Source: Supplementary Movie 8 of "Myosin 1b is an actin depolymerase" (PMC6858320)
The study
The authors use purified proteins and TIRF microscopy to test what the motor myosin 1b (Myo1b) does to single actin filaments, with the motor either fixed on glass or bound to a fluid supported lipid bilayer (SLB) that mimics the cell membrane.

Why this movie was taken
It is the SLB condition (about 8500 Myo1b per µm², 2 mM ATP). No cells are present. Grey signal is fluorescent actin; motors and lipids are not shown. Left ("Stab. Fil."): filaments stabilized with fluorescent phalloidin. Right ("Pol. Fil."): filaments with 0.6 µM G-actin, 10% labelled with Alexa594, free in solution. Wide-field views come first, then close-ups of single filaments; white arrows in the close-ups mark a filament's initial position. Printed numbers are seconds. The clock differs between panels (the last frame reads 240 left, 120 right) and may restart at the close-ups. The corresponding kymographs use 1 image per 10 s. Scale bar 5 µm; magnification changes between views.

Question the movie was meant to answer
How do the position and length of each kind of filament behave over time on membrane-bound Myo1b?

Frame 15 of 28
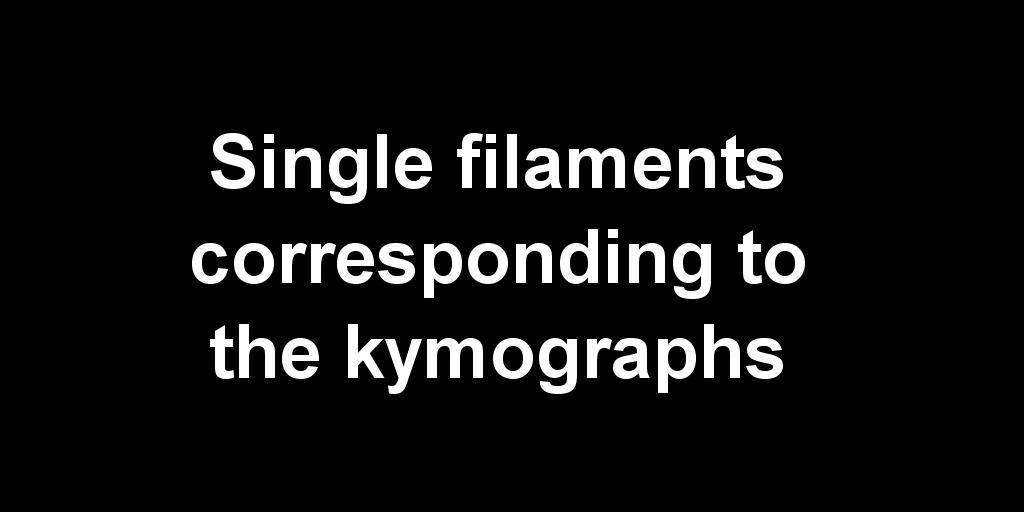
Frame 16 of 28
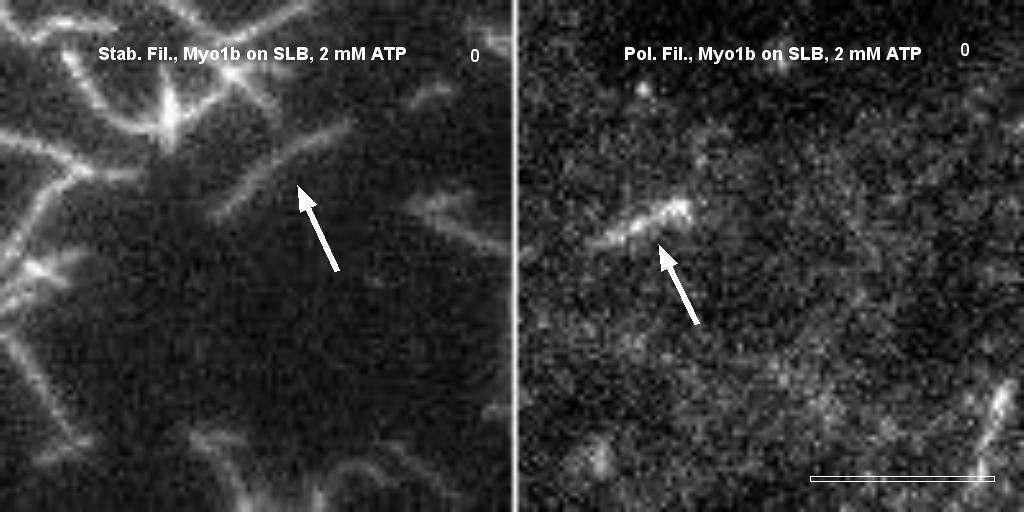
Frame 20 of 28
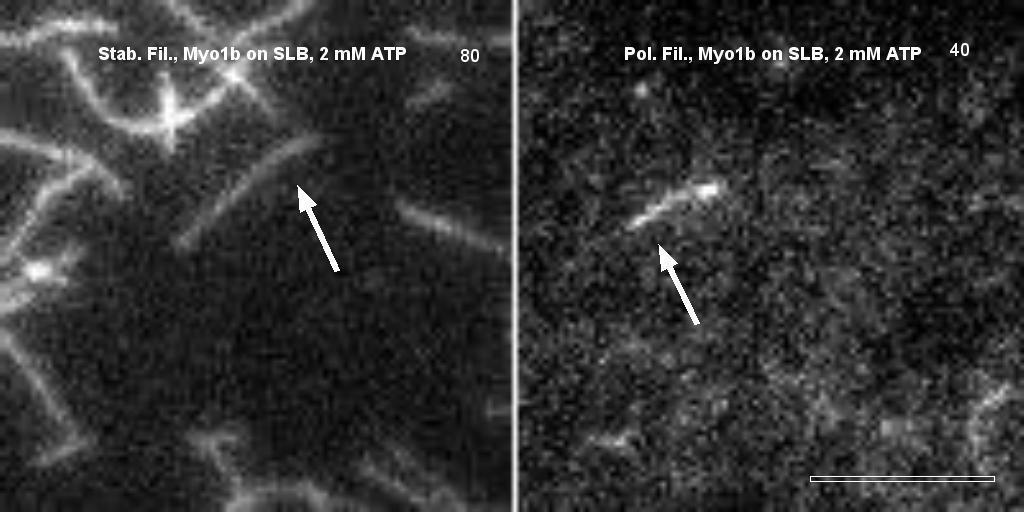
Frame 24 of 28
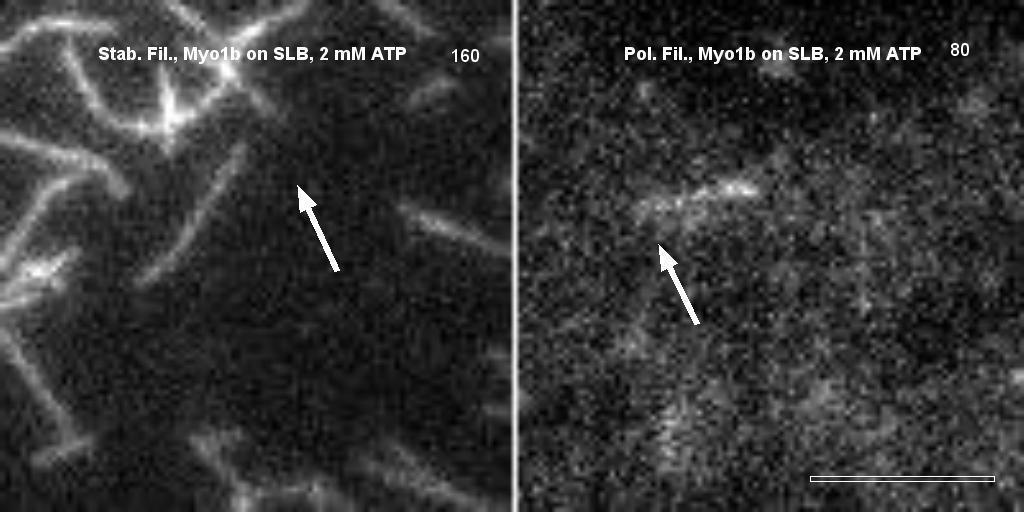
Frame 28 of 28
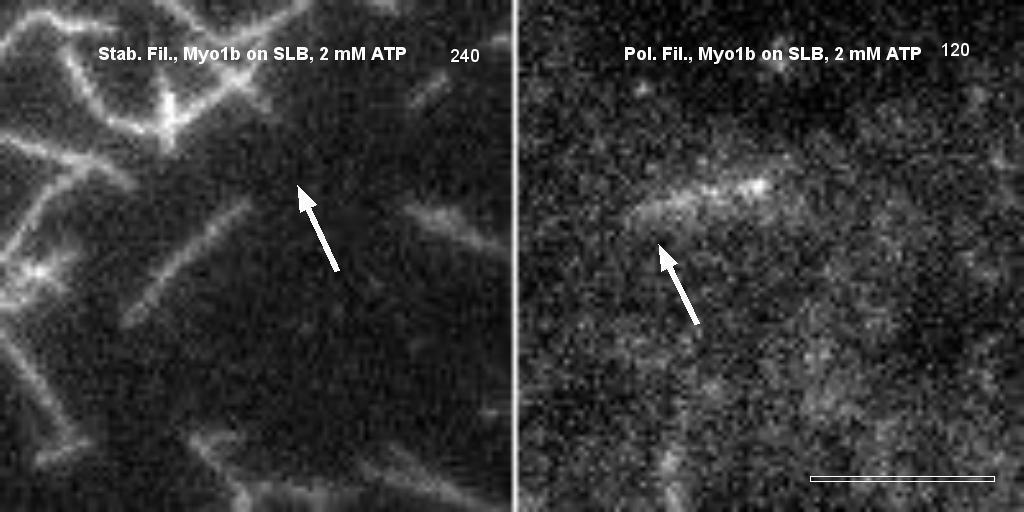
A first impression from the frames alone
Growth may switch on when the trailing end stops being carried forward. Seen: up to about 40 s both ends move forward and the span does not grow (about 2.9 µm at the start, perhaps 2.5 µm at 20 s). Later the trailing end is nearly parked in the lab frame while the bright front advances about 1.4 µm, and the span reaches about 3.5 µm. Most of the gain therefore falls after parking, at very roughly 10-13 nm/s. Known: free barbed-end growth at 0.6 µM is expected near 12-15 nm/s. Inference: this is two regimes rather than uniform slowing. Assembly stalls while motors drag the probable barbed end, and runs near the free rate when that end is no longer transported. A site that holds the barbed end while subunits insert would also keep it stationary. An average over 120 s would hide such a switch.

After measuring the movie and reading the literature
Apparent actin growth switch is not established
One filament pushed by membrane-bound myosin 1b seems to stay the same length for about 40 seconds and then grow once its rear end halts, but with one filament and a faint rear end this cannot be told securely from steady growth, and the halted rear does not show what caused it.

The decisive tests cannot be run here: there are no speckles, no marked barbed end, one image per 10 s, and one close-up bilayer filament (1 of 1). The question is whether that filament grows in two regimes: none while its rear is carried forward, near the free rate once its rear stops.

What is seen. Drift is absent and the clock sound. Length is flat for 40 s (0.4±3.4 nm/s), then rises at 11.6±1.7 nm/s. Both ends move at about 26 nm/s at first; later the rear nearly parks, and after 100 s the bright front nearly stops too.

Is it more than steady growth? Suggestive, not established. With the measured errors, steady growth gives this contrast in only 0.3-2.2% of trials, and dropping the outlying 70 s frame strengthens it. Against that, a fitted break is not clearly better with all frames (p about 0.15), 40 s was chosen from the same data, and later splits give early slopes of 4-6 nm/s. Synthetic filaments in the movie's background gave 1 of 22, but that simulator is noisier than the data.

What caused it is untested. If the rear is the barbed end, as Fig. 1e marks it, its speed is sliding minus growth. A parked rear only says the two are about equal, and errors on a faint rear create the proposed relation.

Other filaments are mixed and mostly unfavourable. On glass, 0 of 3 show a switch; two grew at 9 and 16 nm/s while moving, though their early errors are wide. A non-sliding bilayer filament grew at 12.8±3.7 nm/s for 40 s, as the idea predicts, then stopped for 70 s while still not carried, as it does not.

The paper's constants predict 9.3 nm/s for this condition; I find 8.6±1.0 overall. Fig. 3e shows near-linear growth from the start, unlike my early segment, but the Fig. 3b front travels about twice as far as in the movie, so the two may not match. Occasional barbed-end pauses on tethered filaments are published (PMC4375888).

I judge steady slowed growth with a poorly seen rear about 60% likely, a real lull of known kind about 27%, transport-gated assembly about 5%, and misjudged tail throughout about 8%. 'Not real' here means the switch is not established, not that it is disproved.

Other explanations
(1) A real early lull in growth, not caused by transport: about 27%. For: early slope 0.4±3.4 nm/s and the tests above; occasional barbed-end pauses are published (PMC4375888); a non-sliding filament in this field also grows in bouts (below). Against: not resolved once the break is fitted with all frames.
(2) Growth gated by transport, or a site holding the barbed end: about 5%. For: late rate 11.6±1.7 nm/s is close to the free 13.9; a non-sliding bilayer filament lengthened at 12.8±3.7 nm/s from 10 to 50 s (moving end 13.5±3.0). Against: the same filament then stopped for 70 s (-0.1±3.1) while still not carried; glass filaments 3d and 1b grew at 8.9±1.3 and 15.6±1.5 nm/s while moving; here length hardly changed when the front was slowest (3.70, 3.70, 3.81 µm at 100-120 s).
(3) Tail visibility dominating, so even the late growth is misjudged: about 8%. Fitted amplitude falls from about 140 to 100 and the tail blurs after 70 s.
(4) Drift, wrong clock, spliced frames: excluded.

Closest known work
PMC6858320 (source, opened): same assay; sliding raises the barbed-end off-rate and slows mean growth; one slope per filament, no switch.
PMC4375888 (opened) is the nearest other paper: single-filament TIRF, barbed ends grow at constant velocity with occasional pauses on side-binding tethers including inactivated myosin II. Same: intermittent barbed-end growth of surface-held filaments. Differs: no active sliding, no membrane. What would be left as new is only a dependence of pausing on transport, which is untested here.
PMC7522023 (not opened): myosin 1b gliding and branched actin. PMC4860596 (not opened): force from membrane-bound myosin-1c. Five searches showed no report of transport-gated elongation in titles and openings.

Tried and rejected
First version of this report called the contrast 'within noise'; a null using the real residual scatter showed that was too strong, because the synthetic test is noisier than the data. Free-slope erf fit: tail failed at 70, 80 s. Tracks in Movie 3b and most of Movie 1b broke or merged. First frame of the stationary filament (6.49 µm) and the slope including it discarded, redone without it. Movie 4 growth of 2.2±0.6 nm/s is well below the paper's glass rate of about 8 nm/s, so that track may under-measure and is weak evidence. Other sliding bilayer filaments were too faint or crowded in the wide view to track. Figure files could not be digitised; read by eye.

